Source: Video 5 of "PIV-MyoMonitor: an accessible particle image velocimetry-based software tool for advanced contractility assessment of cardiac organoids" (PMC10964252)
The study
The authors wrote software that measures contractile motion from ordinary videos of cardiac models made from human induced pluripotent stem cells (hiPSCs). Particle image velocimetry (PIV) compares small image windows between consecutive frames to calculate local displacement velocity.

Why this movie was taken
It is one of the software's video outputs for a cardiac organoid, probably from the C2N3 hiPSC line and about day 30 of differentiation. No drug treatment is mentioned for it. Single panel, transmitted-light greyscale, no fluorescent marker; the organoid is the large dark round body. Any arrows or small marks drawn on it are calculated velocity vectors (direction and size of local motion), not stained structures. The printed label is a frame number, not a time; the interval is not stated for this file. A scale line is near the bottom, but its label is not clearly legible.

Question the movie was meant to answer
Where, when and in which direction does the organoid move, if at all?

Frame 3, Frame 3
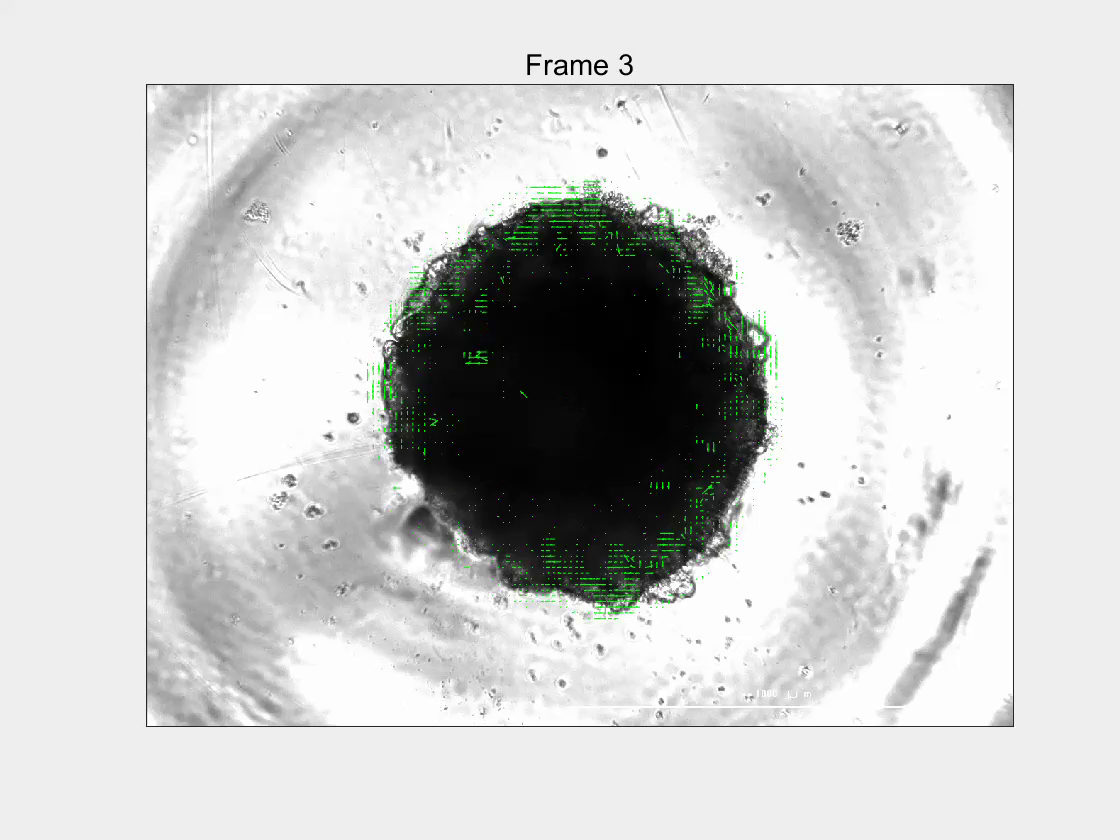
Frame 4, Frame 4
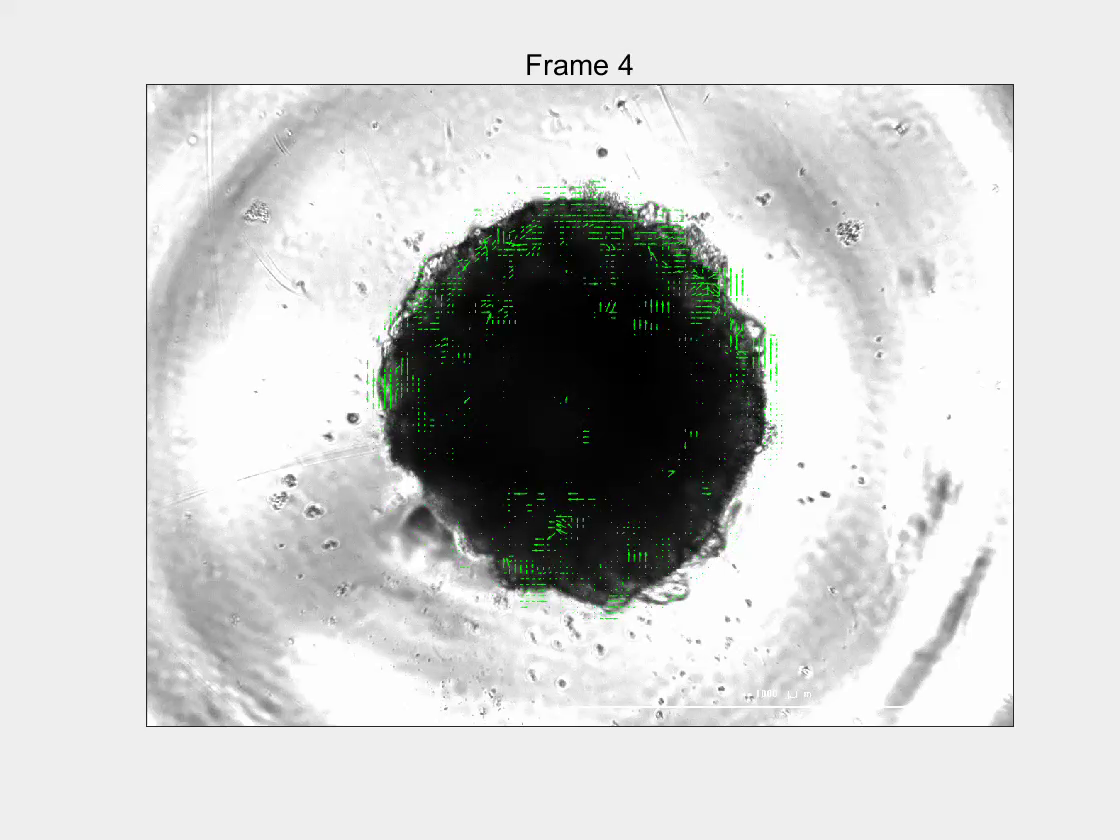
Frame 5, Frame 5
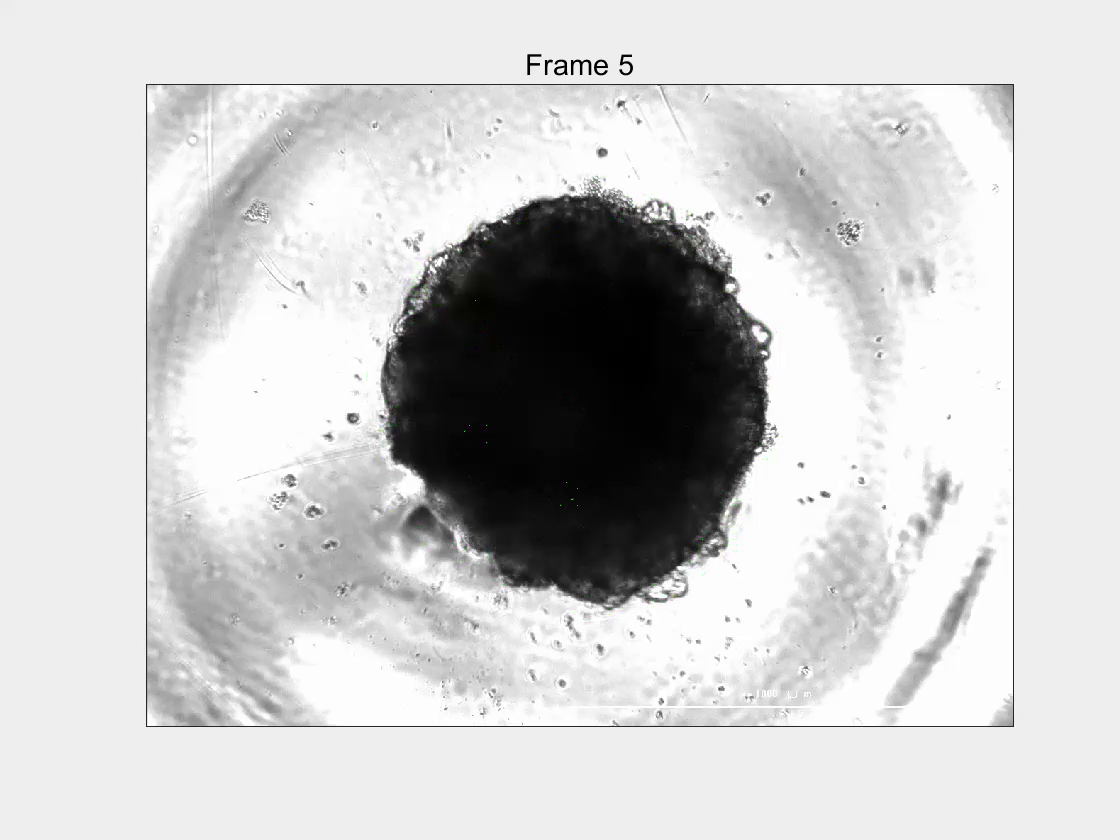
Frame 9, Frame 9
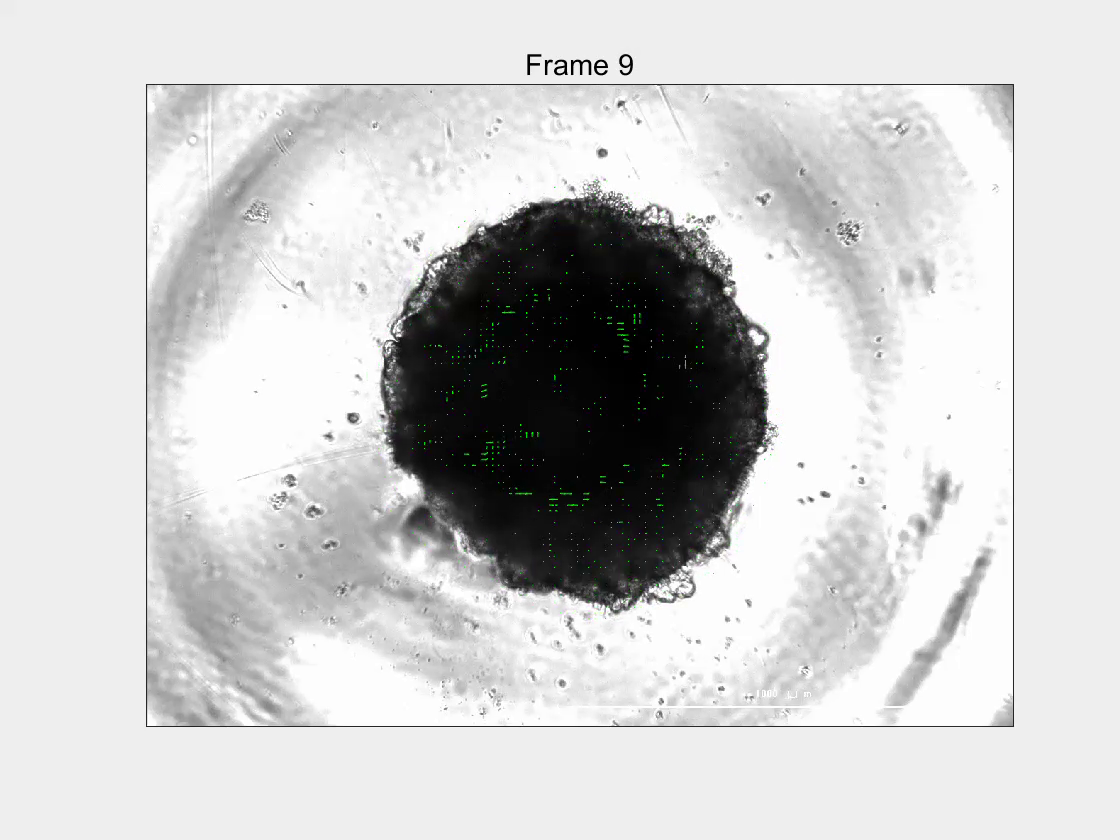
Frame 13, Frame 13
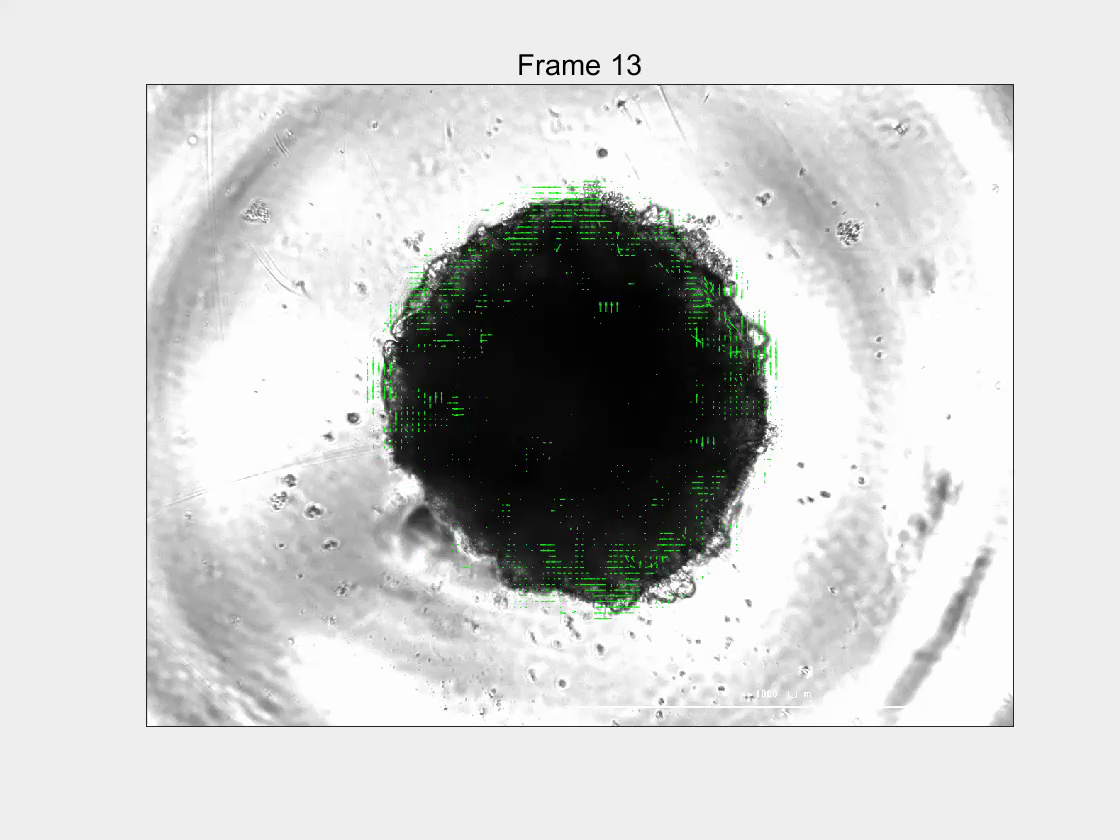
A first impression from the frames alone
Each beat carries the organoid round an open loop (left, then up and right, then down) with almost no change in outline area. Seen: the rim moves left by about 1% of the diameter, the upper rim and left flank then rise while moving back right, and the whole rim finally drops to rest. The loop is clearest in beats 1-3 and 5; frame 34 catches beat 4 at an intermediate position. The left edge bulges outward at first, and debris stays fixed. Known: a uniformly contracting free ball would pull its edges toward one centre and roughly retrace its path. Inference: outgoing and return paths differ because regions peak in sequence, because an off-centre contraction rocks or rolls the ball, or because shortening along the viewing axis is hidden. A scalar speed or area trace would miss this path and could misjudge contractility.

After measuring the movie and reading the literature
Beating heart organoid rocks round a loop
In all five recorded beats, one ball of human heart tissue swung left, then up, then back to rest along a different path with almost no change in outline area, and most of the loop looks like whole-ball rocking rather than squeezing.

A cardiac organoid that shortened evenly should draw its rim inward and let it out along the same line. This one does not, in 5 of 5 beats. What is missing comes first: one projection, about nine frames per second, no faster or side-view video, no gel-embedded organoid and no non-beating control. The path is seen; its cause is not tested.

Rim tracking in the arrow-free copy (Video4) shows that in beats 1-3 the body goes about 0.8% of its diameter left, then to a position about 0.6% above rest with a half-degree turn, then home. In beats 1, 2, 3 and 5 the two displaced positions lie 64-72 degrees apart as seen from rest. The enclosed area has the same sign in 19-20 of 22 good patches and is hundreds of times the resting noise; in beats 1-3 it repeats patch by patch with r about 0.99. Beats 4 and 5 fall at other phases. Debris medians stay within 0.02%, though a few late patches reach 0.29%. Outline area changes by under 0.4%, with no shrinkage beyond resting wander.

Several images are repeats, including 5=6, 15=16, 25=26, 34=35 and 43=44. Each beat is drawn from two or three distinct positions, and the smooth loop comes from combining beats. The repeats do not create the loop, but they coincide with zero-speed gaps between paired peaks in the authors' trace.

The first reader offered sequential contraction, rocking and hidden shortening. Its own refuting test was to subtract rigid motion. This removes about 85-90% of loop area in beats 1, 2, 3 and 5, so the loop is mainly whole-body rocking, plausible for an organoid formed in a low-attachment V-shaped well. Against a purely rigid account, rigid motion explains only 56-64% of squared rim displacement. The rest is deformation or tracking error. A small repeatable residual loop, and early upper-right movement in one beat (frame 33), leave room for regional sequence but cannot prove it.

Of two other organoids, Video14 loops in five sampled beats, but with an area fall of up to 1.5%. Video15 is equivocal: its rim median loops, yet its centroid nearly retraces. I claim nothing about organoids in general.

In the text and figures examined (Figures 1, 2, 3 and 5, Table S1), the paper shows scalar speed and heat maps, not paths. Its force formula treats displacement as radius change, which rocking would contaminate. The nearest opened paper, PMC7511828, shows contraction and relaxation differing spatially in attached sheets. The free-organoid loop is what remains new. It is real, mostly mechanical, and useful mainly as a measurement warning.

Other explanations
1. Regional sequential contraction as the main cause of the loop (about 15-20%; more likely as a minor contributor). For: at early-phase frame 33 (1 of 5 beats) the upper-right patch already moves about 0.5% left while the others printed move 0.2% or less, and a small rigid-subtracted loop repeats. Against: most loop area goes when rigid motion is removed; about 9 fps with repeats cannot time a wave.
2. Shortening along the viewing axis, or bulging in the image plane at near-constant volume (10%). For: outline area rises slightly at the first position, and it rises about 0.3% at peak in Video15. Against: this accounts for unchanged area, not for a path that fails to retrace. Untestable in one projection; it may coexist with rocking.
3. Camera, stage or codec artefact (<3%). Against: debris medians are nearly fixed, the loop repeats, and arrow-free Video4 agrees with Video5. For: a few debris patches shift by up to 0.29% late in the movie.
4. False loop from repeated frames (<3%). Repeats lose time points but cannot move the first position off the line from rest to the second.

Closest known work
Nearest opened: PMC7511828 (opened, passages): hiPSC cardiomyocyte sheets; contraction starts at several sites, relaxation starts at the centre, and motion directions depend on the pacing site. Same: contraction and relaxation differ spatially. Differs: attached monolayer, no rigid-body loop. Left as new: the repeated loop of a free organoid and its large rigid component.
PMC13492994 (opened, passages): full-field displacement and asynchrony metrics in cardiac microbundles. Same: measures space-time heterogeneity. Differs: microbundles rather than a free ball; no loop found in the passages read.
PMC5618030 (opened, passages): pixel-movement beat plots of cardiac organoids; no path in the passages read.
PMC12119561 (abstract opening only): rigid motion of perfused hearts as an error source in electrocardiographic imaging; same type of confounder, different system.
PMC7033479 (abstract opening only): video motion analysis of cardiac spheroids; no loop mentioned there.
Six searches returned no organoid loop paper, but they cover titles and abstracts only.

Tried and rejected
Tracking on arrow-covered Video5 frames with green pixels masked gave the same sequence but noisier patches, so Video4 was used for the numbers. The first Video4 run failed on a crop and the first loop-area run on a print error. Treating frames 5-6 as a true plateau was rejected because repeats also occur during rest and slow drift. Camera motion was rejected by debris tracking.
Against my reading: in Video14 the outline area falls by up to about 1.5%, so 'almost no area change' is not general; its first frame is not at full rest, and it had no debris control or rigid subtraction. In Video15 the centroid nearly retraces a line, and resting rim error (0.2-0.3% rms) is as large as the sideways part of the median loop (0.18%), so I no longer count it as a repeat. Video1 could not be opened (limit).

